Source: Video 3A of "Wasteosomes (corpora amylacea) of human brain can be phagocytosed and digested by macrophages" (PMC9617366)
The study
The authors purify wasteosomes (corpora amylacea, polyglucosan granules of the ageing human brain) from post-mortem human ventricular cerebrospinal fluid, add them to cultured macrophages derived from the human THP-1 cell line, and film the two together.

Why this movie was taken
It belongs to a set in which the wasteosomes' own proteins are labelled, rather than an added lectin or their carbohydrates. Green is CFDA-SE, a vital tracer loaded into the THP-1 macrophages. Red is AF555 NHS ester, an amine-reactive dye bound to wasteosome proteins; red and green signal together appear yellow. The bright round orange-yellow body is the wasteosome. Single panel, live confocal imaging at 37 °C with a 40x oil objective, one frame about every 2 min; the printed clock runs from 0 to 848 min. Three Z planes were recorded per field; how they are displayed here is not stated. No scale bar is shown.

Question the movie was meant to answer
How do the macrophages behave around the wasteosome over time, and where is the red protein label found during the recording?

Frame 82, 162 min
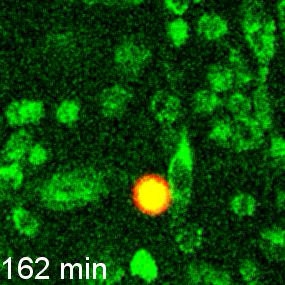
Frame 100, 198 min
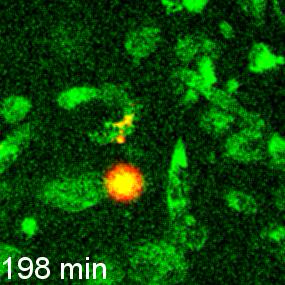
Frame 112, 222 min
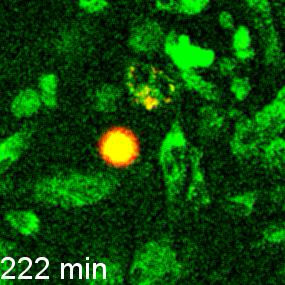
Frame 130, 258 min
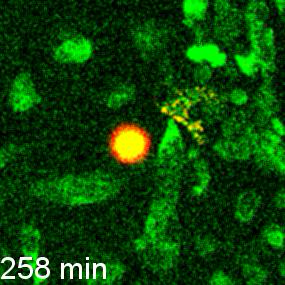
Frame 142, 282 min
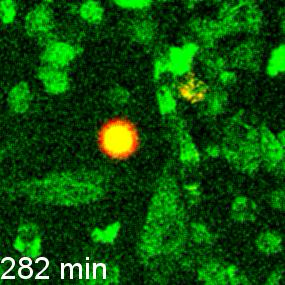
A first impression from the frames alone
AF555 cargo goes from a few large beads to many small spots spread through one cell in about an hour. Seen: from about 178-182 min AF555 material sits at one end of a small macrophage, as a few coarse beads at 192-198 min. By 218-222 min it surrounds a dark oval as many smaller spots, and by 242-258 min it forms lines and a branched network. The material travels with the cell. Established: phagosomes shrink by membrane fission and tubulation as they mature, and the products move along microtubules. Inference: this may be phagosome resolution, meaning breakdown of protein cargo taken up earlier. That would be a processing step happening while the intact granule sits nearby. Flattening of the cell into the focal plane could also reveal spots that were already there.

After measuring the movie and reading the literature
Clustered wasteosome protein reappears as scattered spots
In the one macrophage measured, red-labelled wasteosome protein is seen first as a tight bright clump and an hour later as scattered spots, but visible red rises about five-fold meanwhile, so the images cannot tell cargo breaking up from a cell flattening and bringing more of its contents into view.

The tests that would decide this (Z-stacks, a lysosome marker, blocking fission) cannot be run here, and flattening of the cell could not be measured. Everything below concerns one macrophage and one event.

Macrophages can break an ingested vacuole into smaller vesicles, a stage called phagosome resolution. The first reader asked whether this movie catches it.

The visible change is real. One or two bright beads sit at one pole of a cell near the granule; by 222 min spots surround a dark oval, and soon some align in lines. Peaks per frame rise from 2 to about 18.

Fission should divide a fixed amount of label. Visible red instead rises almost five-fold and swings by a third within a few frames; clipping accounts for only 4-19%. Red sum follows cargo extent, across the record and frame to frame. Large spots become more frequent, not fewer, though a synthetic control shows a conversion would be detected. This meets the refutation condition the first reader set.

Some results go the other way. The cargo becomes less coarse and less saturated, and those changes do not follow red sum. At matched extent, early cargo is brighter than late. The cargo bunches up again at 276-282 min, but as crowded fine spots rather than the original beads. Some real breakdown is therefore possible.

My best reading, an inference at about 60%, is that a rounded cell with most vesicles off-plane flattened, spreading a cluster into view. Fission as main cause gets about 25%.

A side point concerns the paper. Its Fig. 3A starts at 180 min with this cell apparently empty and reads later spots as transferred from the wasteosome. At 178 min a dim red spot already sits on the cell's side facing away from the granule, above the red noise of frames 1-89. The cell may have brought cargo with it. Earlier or off-plane contact, and some later uptake while the cell stays near, are not excluded.

The full sequence repeats in 0 of 5 movies opened. Videos 1A and 2A are partly alike; Video 3B, the only other AF555 movie, and sampled frames of 4B show no conversion; the 3D view in 1B shows coarse and fine red together in one cell. The paper pictures this cell but does not measure its spots. Resolution is known, and a succinimidyl ester dye is a listed probe for it. Little is new, and the cause stays open.

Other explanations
1. Phagosome resolution (fission/tubulation), about 25% as the main cause; may act together with flattening. For: brightest beads decline independently of red sum, fine spots and lines appear, process well established. Against: no bead is seen to split, signal not conserved, large-spot count does not fall. Lines may be rows of unresolved spots.
2. New uptake from the nearby granule (the authors' erosion reading), about 10%. For: the cell passes close and red rises afterwards; centre distance stays 49-66 px (granule radius ~22 px), so the cell does not clearly leave the granule during the rise. Against: first red lies on the side facing away; no red bridge seen; granule area stays 1484-1639 px, though that would not detect a small loss. Contact off-plane or before frame 90 is not excluded.
3. Display artefact, about 5%. Against: clipping 4-19%; red under saturated green averages 6 (99th percentile 36) of 255 against 2 (18) in background, so bleed-through is far below the cargo; smoothed frame correlation at 85-150 is 0.76-0.93 with no duplicated frames. The lowest value, 0.76 at frame 142, is continuous by eye.
4. Spots on the cell surface rather than inside: cannot be separated here.

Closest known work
Nearest opened: PMC9617366 (source). Same cell and spread spots in Fig. 3A, and fragmentation/spread described for Video 1A; differs in reading uptake/erosion, with no spot size or number.
PMC7984381 (opened, passages): describes phagosome resolution and lists a carboxytetramethylrhodamine succinimidyl ester for phagolysosomal fission/fragmentation. Same process and dye chemistry; methods guide, no wasteosomes.
PMC9813420 (opened, passages): tubulovesicular breakdown of phagolysosomes into lysosomes, citing Levin-Konigsberg 2019 and Lancaster 2021; other cargo.
PMC8241537 (Lancaster 2021): tried, not in the collection; known only through PMC9813420.
PMC10023159 (abstract only): engulfed exophers broken into smaller vesicles in C. elegans.
PMC10354229 (abstract only): endolysosome clustering in LPS-activated macrophages.
Left as new: only the measured time course in one cell, whose cause is undecided.

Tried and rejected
- Conservation of red, needed for fission: failed, ~5-fold rise.
- Saturation hiding bead mass: adds only 4-19%.
- Loss of large spots, needed for conversion: not found; synthetic control works. Merged spots count as large, a weakness of this test.
- Time against cargo extent: extent explains red sum and most of peak number. Coarseness keeps a time effect in frames 92-130 (o3 -0.39, saturation -0.56), o3 losing it when 139-142 are included (0.04) but saturation keeping it (-0.51).
- Frame-to-frame test: supports extent for red sum and peaks, not for coarseness.
- Green footprint for flattening: failed.
- Corrected from my first version: the 3-6 px noise ceiling held only for frames 60-89; the cell does not steadily move away at 111-121; re-compaction is not a return of discrete beads.
- Later cargo at 634-822 min: not measured, identity unknown.

